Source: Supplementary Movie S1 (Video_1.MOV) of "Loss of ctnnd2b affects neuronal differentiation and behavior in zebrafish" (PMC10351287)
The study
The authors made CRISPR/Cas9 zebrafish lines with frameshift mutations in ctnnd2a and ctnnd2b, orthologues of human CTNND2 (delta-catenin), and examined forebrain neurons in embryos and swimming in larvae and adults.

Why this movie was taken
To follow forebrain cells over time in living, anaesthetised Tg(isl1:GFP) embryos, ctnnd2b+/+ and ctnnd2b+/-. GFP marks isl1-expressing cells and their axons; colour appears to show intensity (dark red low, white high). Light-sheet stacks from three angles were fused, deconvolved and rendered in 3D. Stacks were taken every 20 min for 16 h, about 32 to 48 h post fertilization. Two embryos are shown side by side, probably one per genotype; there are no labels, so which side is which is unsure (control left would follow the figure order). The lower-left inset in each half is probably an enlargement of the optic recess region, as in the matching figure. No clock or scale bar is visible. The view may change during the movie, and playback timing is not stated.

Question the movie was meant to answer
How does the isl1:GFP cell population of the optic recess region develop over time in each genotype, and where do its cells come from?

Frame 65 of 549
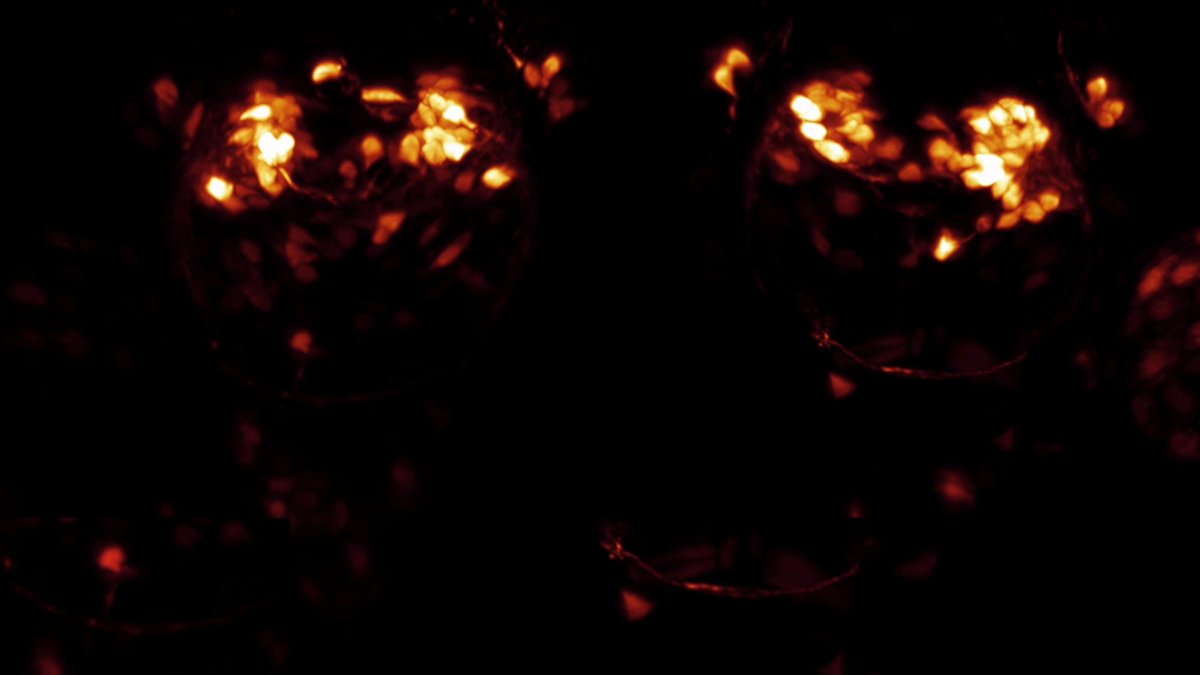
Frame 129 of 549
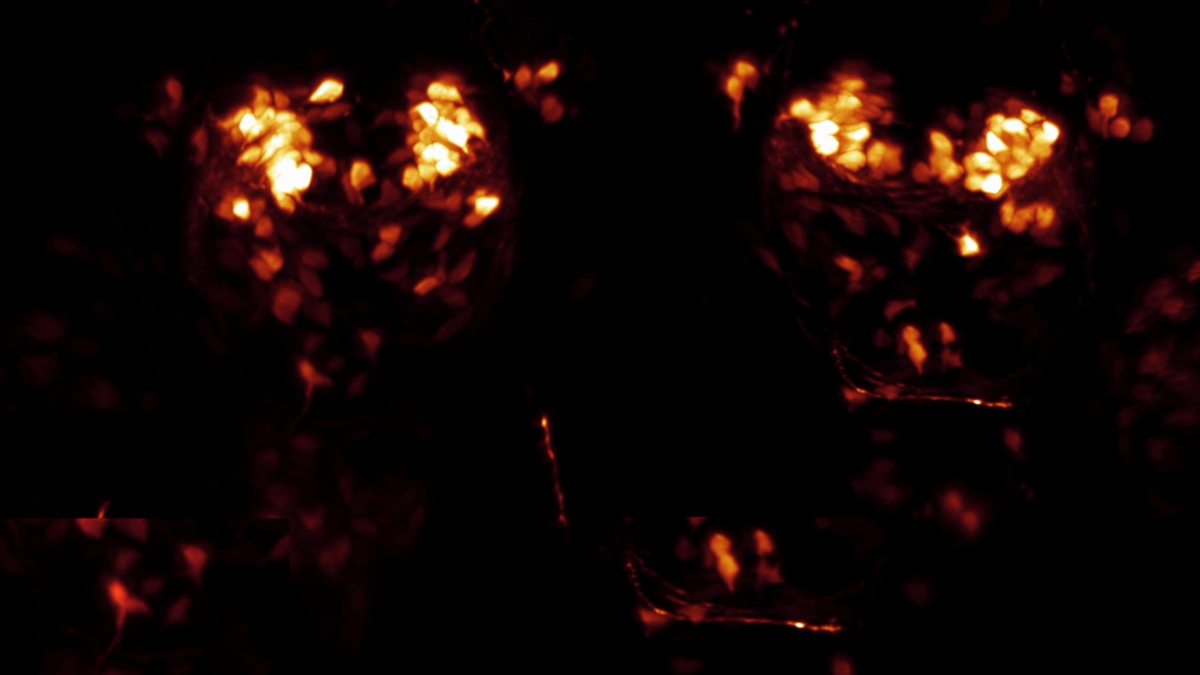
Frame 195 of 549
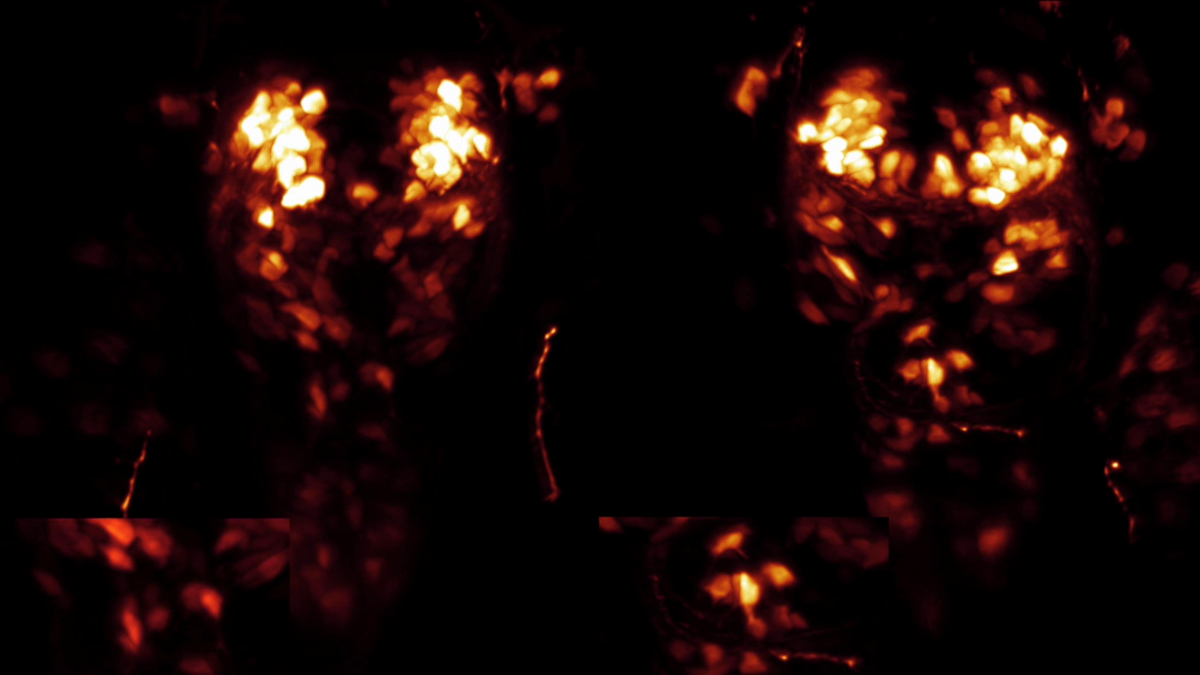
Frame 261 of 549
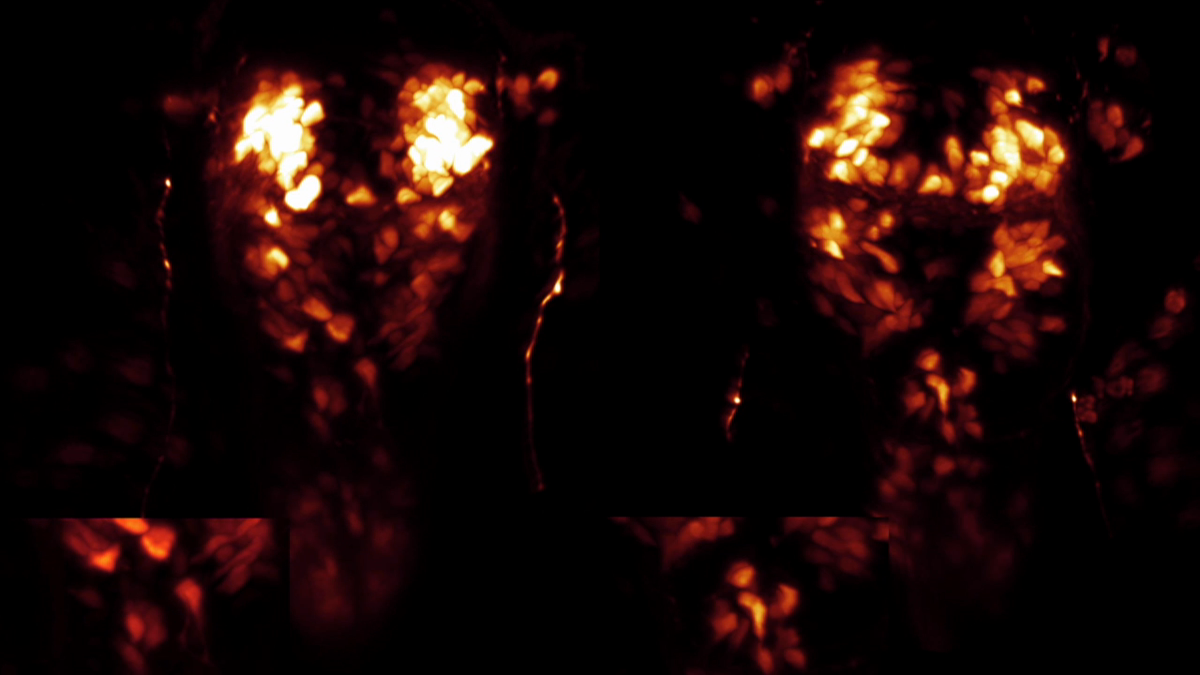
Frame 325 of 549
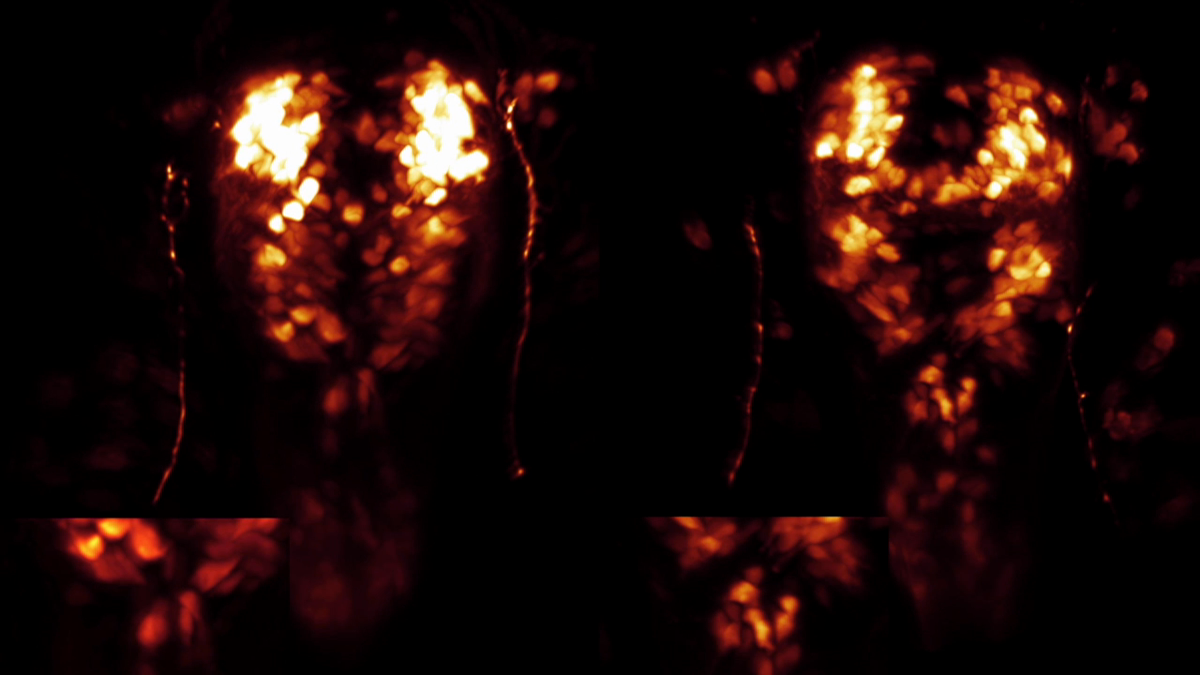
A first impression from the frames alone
The right embryo builds a larger, brighter optic recess group than the left, even when matched by stack number. In the right embryo, a bright pair grows into a group of several bodies by about frames 195-258. The left group stays dim and small throughout, and rotating it hides or reveals only a few bodies. The left telencephalic clusters are very bright, so generally weak GFP in that embryo is an unlikely explanation. If the right embryo is the heterozygote, reduced ctnnd2b dose would go with more isl1 neurons here, but sides are unlabelled and there is one embryo each.

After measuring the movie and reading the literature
Mutant embryo builds a brighter optic recess cluster
In one embryo of each kind, the one that the paper's figure shows to carry a broken copy of ctnnd2b builds a brighter group of isl1 cells in the optic recess than its normal neighbour, which is the paper's own result, while a higher cell number is less certain from this movie.

The tests that matter most could not be run: there is one embryo per genotype, no 3D data, and no label for division, death or fate. One test came out weak. When each embryo is judged against its own brightest cell, the right has only slightly more optic recess bodies (8-10 against 5-8 at movie frames 210-335), and at equal stack number the counts are close or reversed until stack 31. So "larger" is not secure from this movie.

"Brighter" is secure for this pair. From frame 129 to 325 the right group carries three to five times more display signal. This holds at 6 of 6 frames when the box edges are moved by up to 10 pixels, at 7 of 8 equal stack numbers, failing only at stack 16, and in 4 of 4 pairs matched on the appearance of lateral axons. The left telencephalon is the more saturated one, the hypothalamus is similar, and rotation reveals no large hidden left group. However, the neighbouring lower diencephalic clusters are also 1.4-2 fold brighter on the right, so part of the contrast is regional. The left group also contains several dim bodies, and the insets cannot be compared because their colour mapping differs.

The halves play at different rates, about 40 and 60 steps over 372 frames, whereas Methods give 20 minutes for 16 hours. This does not explain the signal difference, but it makes the ages printed on paired panels uncertain; that is inference from a by-eye match.

The paper answers the reader's question. Fig. 3 labels the left embryo +/+ and the right +/-, and the text reports progressively more Isl1:GFP cells in the heterozygote's optic recess region and very few in control. Blinded counts in 13-21 embryos per group average about 2 in controls and 7.5 in heterozygotes, although individual embryos overlap. Fig. 2 and Supplementary Fig. S3 show the same ectopic cells in fixed tissue. The source credits a 2015 morpholino study, which I could not open.

The reader's interpretation is therefore supported by the paper's groups, not by this pair alone. Misspecification as the mechanism remains the authors' inference. Nothing biological is left as new.

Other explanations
1. Ordinary variation between embryos (about 10%): overlap in Fig. 1C and n=1 each make it possible; the group difference argues against.

2. Broadly brighter diencephalic GFP in the right embryo (about 5% as whole cause, probably a contributor): neighbouring clusters are 1.4-2 fold brighter, but the ORR difference is 3-5 fold, the hypothalamus is similar and the left telencephalon is more saturated.

3. Staging or playback mismatch (under 5%): halves step at different rates. Against: signal is higher on the right when matched by movie frame, by stack (7 of 8) and by axon landmark (4 of 4). By axons the left is not younger.

4. Depth or display hiding left cells (contributor to the count): dim left bodies appear at permissive thresholds; rotation reveals only a few.

5. More GFP per cell rather than more cells: not excluded by the movie; the paper's blinded counts favour more cells by 54 hpf.

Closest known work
PMC10351287 (opened; the source paper, and the nearest known result): same movie, same claim, with group counts. Left as new: nothing biological; only the per-stack comparison and the unequal number of time points.

PMC12772691 (opened by keyword): human CTNND2 neural lines with altered differentiation; cites the zebrafish work; no ORR counts in the passages read.

PMC5390081 (opened by keyword): defines the ORR; no ctnnd2b in the passage read.

Hofmeister et al. 2015: not found by search and not opened; known only through the source, which says its ctnnd2b morpholino gave ectopic isl1 forebrain neurons.

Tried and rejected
Comparing insets: rejected, different colour mapping. One fixed-threshold count as proof of more cells: rejected, it favours the brighter embryo. Hand-drawn box as cause of the signal difference: rejected, survives edge jitter at 6 of 6 frames. Younger control as main cause: rejected by stack and axon matching. Computed matching of Fig. 3 to frames: could not be run, figure files not in the sandbox. Tests the claim needs but that cannot be run here: 3D soma counts, replicate embryos, division and death labels.

